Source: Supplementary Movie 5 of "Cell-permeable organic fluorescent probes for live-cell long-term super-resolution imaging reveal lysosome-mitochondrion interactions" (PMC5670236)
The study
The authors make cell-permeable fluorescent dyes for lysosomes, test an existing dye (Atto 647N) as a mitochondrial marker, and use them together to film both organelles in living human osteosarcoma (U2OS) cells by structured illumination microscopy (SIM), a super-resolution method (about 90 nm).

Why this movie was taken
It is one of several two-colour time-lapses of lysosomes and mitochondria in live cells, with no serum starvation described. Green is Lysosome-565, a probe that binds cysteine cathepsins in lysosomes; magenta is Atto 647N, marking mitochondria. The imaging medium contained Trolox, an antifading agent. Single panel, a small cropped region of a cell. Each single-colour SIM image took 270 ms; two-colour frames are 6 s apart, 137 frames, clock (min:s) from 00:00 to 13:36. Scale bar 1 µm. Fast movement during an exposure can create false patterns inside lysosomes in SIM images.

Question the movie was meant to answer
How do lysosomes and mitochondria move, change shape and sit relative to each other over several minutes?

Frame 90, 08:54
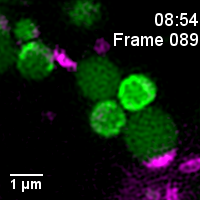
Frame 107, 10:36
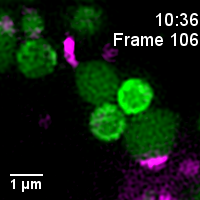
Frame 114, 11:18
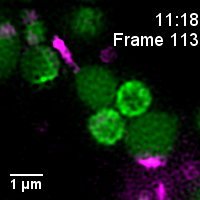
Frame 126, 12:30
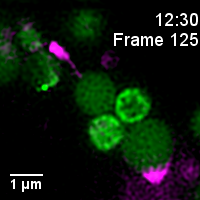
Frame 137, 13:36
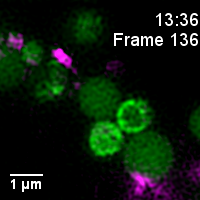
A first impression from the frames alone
Mitochondrion draws out a slender tail from a lysosome-held tip, and the tail ends as a separate-looking speck at that lysosome. Seen: the tip stays by the upper dim lysosome for essentially the whole movie. From about 11:12 it narrows into a thread while the thick body moves toward the capped lysosome. By 13:12–13:36 the thread is interrupted, with a speck left at the dim lysosome. Known: lysosome contacts can mark fission sites, and motors can pull thin mitochondrial tubules. Inference: holding at one end and pulling at the other could shed a very small piece at the lysosome, a strongly unequal division or piecemeal handover rather than midzone fission. The Atto 647N signal may just be too weak in the thread.

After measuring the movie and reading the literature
Stretched mitochondrion seems to leave its tip behind
In one event, a small mitochondrion whose tip moved along with a neighbouring lysosome was drawn into a thread about 100 nm wide, and in the last six frames the thread looked broken with a faint piece left beside that lysosome; this resembles a known kind of tail-shedding, but whether the membrane was really cut cannot be tested in this movie.

What cannot be settled comes first: this movie has no outer-membrane, ER or cytoskeleton label and ends 30 s after the gap appears. Membrane cutting, the nature of the hold and the force are all untested. The claim concerns one mitochondrion, and did not repeat in three other two-colour movies.

The mitochondrion's narrow tip sits beside a dim lysosome, number 6 in the paper. Between frames 109 and 120 the tip moved with that lysosome while the body went the opposite way. That is the best evidence for a hold. It is not a fixed one: early on the tip slid about 70 degrees round the lysosome, and in frames 30-108 its small movements followed the body. As they separated, the space between body and lysosome rose from 0.10-0.17 to about 0.7 µm, and a thread about 100 nm wide appeared. Both ends moved, so the first reader's account, in which only the body moves, is incomplete.

The interruption is real in the images. The weakest point along the brightest path falls from a median of 139 to 72, then 39, and is 0-5 in six of six final frames. It survives blurring, is not predicted by body motion, and a uniform dimming strong enough to break every earlier frame would have left the tip dimmer than the speck is.

Several measurements point the other way. After the gap appears, the speck's net movement is closer to the body's than to the lysosome's, although step by step it is closer to the lysosome. The gap is 60-220 nm, near the resolution limit, and a faint bridge remains at frame 135. At frame 121 the thread nearly vanished and recovered. In Movie 3 a bridge disappeared and seemed to re-form. I therefore put true severance near 40%. Handover for digestion is unsupported: no uptake is seen. The gap lies along the thread, not at the lysosome, so this does not resemble lysosome-marked division sites.

The paper reports this very mitochondrion: adhesion, roughly 10-minute stretch, 91-nm tubule and final transfer. It says the mitochondrion detached, without mentioning magenta left at the rim. Its Supplementary Fig. 12 argues against bleaching.

Breakage of a thin pulled tail is known: tail-autotomy fission occurs naturally in U2OS cells, is driven by pulling force, and moving organelles are suggested as a source of tension (PMC10998583). What remains is one candidate case in which the shed end sits at a lysosome. An outer-membrane marker and a longer 3D recording would decide it.

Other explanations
1. Continuous thread that is too dim, thin or out of focus (about 50%, including rival 2). For: gradual fading; recovery at frames 121-123; speck and body still moving alike; zero-clipped SIM output; lysosome 7 blurs late. Against: general dimming large enough to break all 11 earlier frames would leave the tip at 36, against 65-99 seen.
2. Dye-bearing inner compartment parted inside a continuous outer-membrane tube. Untestable here; tubules with outer membrane but no matrix are reported.
3. SIM pattern, motion or stray object (about 10%). For: stray blobs of this size and brightness were detected 13 times over 137 frames in a 2.75 µm² empty area, at least partly one drifting object. Against: the speck grows out of the earlier tip, six frames running; larger body steps do not predict a weaker thread.
4. Clean detachment from lysosome 6, as the paper says. For: body edge 0.6-0.7 µm from the rim. Against: magenta still at the rim in frame 137.
5. Handover to, or uptake by, lysosome 6 (<5%): the speck stays outside the rim; no engulfment is seen.
6. Tip held by unlabelled ER or cytoskeleton near lysosome 6 (about 40% against lysosomal holding). For: sliding early, weak step correlation later; drift shared with neighbouring lysosomes. Against: co-motion in frames 109-120.

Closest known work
PMC10998583 (PNAS 2024; opened, passages), nearest: tail-autotomy fission. Same: a thin tail leaves a bulky body and disconnects at the junction or within the tubule, naturally, including in U2OS (6.8-10.6% of fissions across U2OS, 3T3, HeLa and NRK-52E); pulling force drives it; moving organelles are suggested as a natural source of tension; tubules may instead retract. Different: outer-membrane label, motor-based pulling; no lysosome-held tip in the passages read.
PMC7478960 (2020; opened, passages): KIF5B-driven thin mitochondrial tubules that extend and retract, linked to ER contacts. Same: thin pulled tubules. Different: not about breakage at lysosomes.
PMC8429648 (2021; opened, passages): lysosomes join ER at division sites; 3 of 100 three-way contacts led to fission, 86 untethered. Different: there the lysosome is at the cut; here it is at the far tip.
PMC9314359 (2022; abstract only): light-forced lysosome contacts induce fission.
PMC5670236 (source; opened): same event, described as transfer.
Left as new: one candidate event in which the shed end sits at, and during stretching moves with, a lysosome.

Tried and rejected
Two lysosome trackers failed by drifting to a neighbour or merging the cluster; their distances were discarded. A gap profile in a check used too wide a corridor and gave 1-3 px; replaced by nearest-edge distance. The neighbouring-ring brightness control overlaps moving objects and was not relied on. A precise body-to-lysosome-7 distance was dropped because that lysosome blurs and merges with a neighbour. Rejected as sole causes: repeated frames, bleaching, uniform dimming, body motion and a one-pixel gap. Not rejected: local loss of dye or focus in a continuous thread. The co-motion test after the gap was inconclusive: net movement favours the body, step-by-step movement the lysosome.

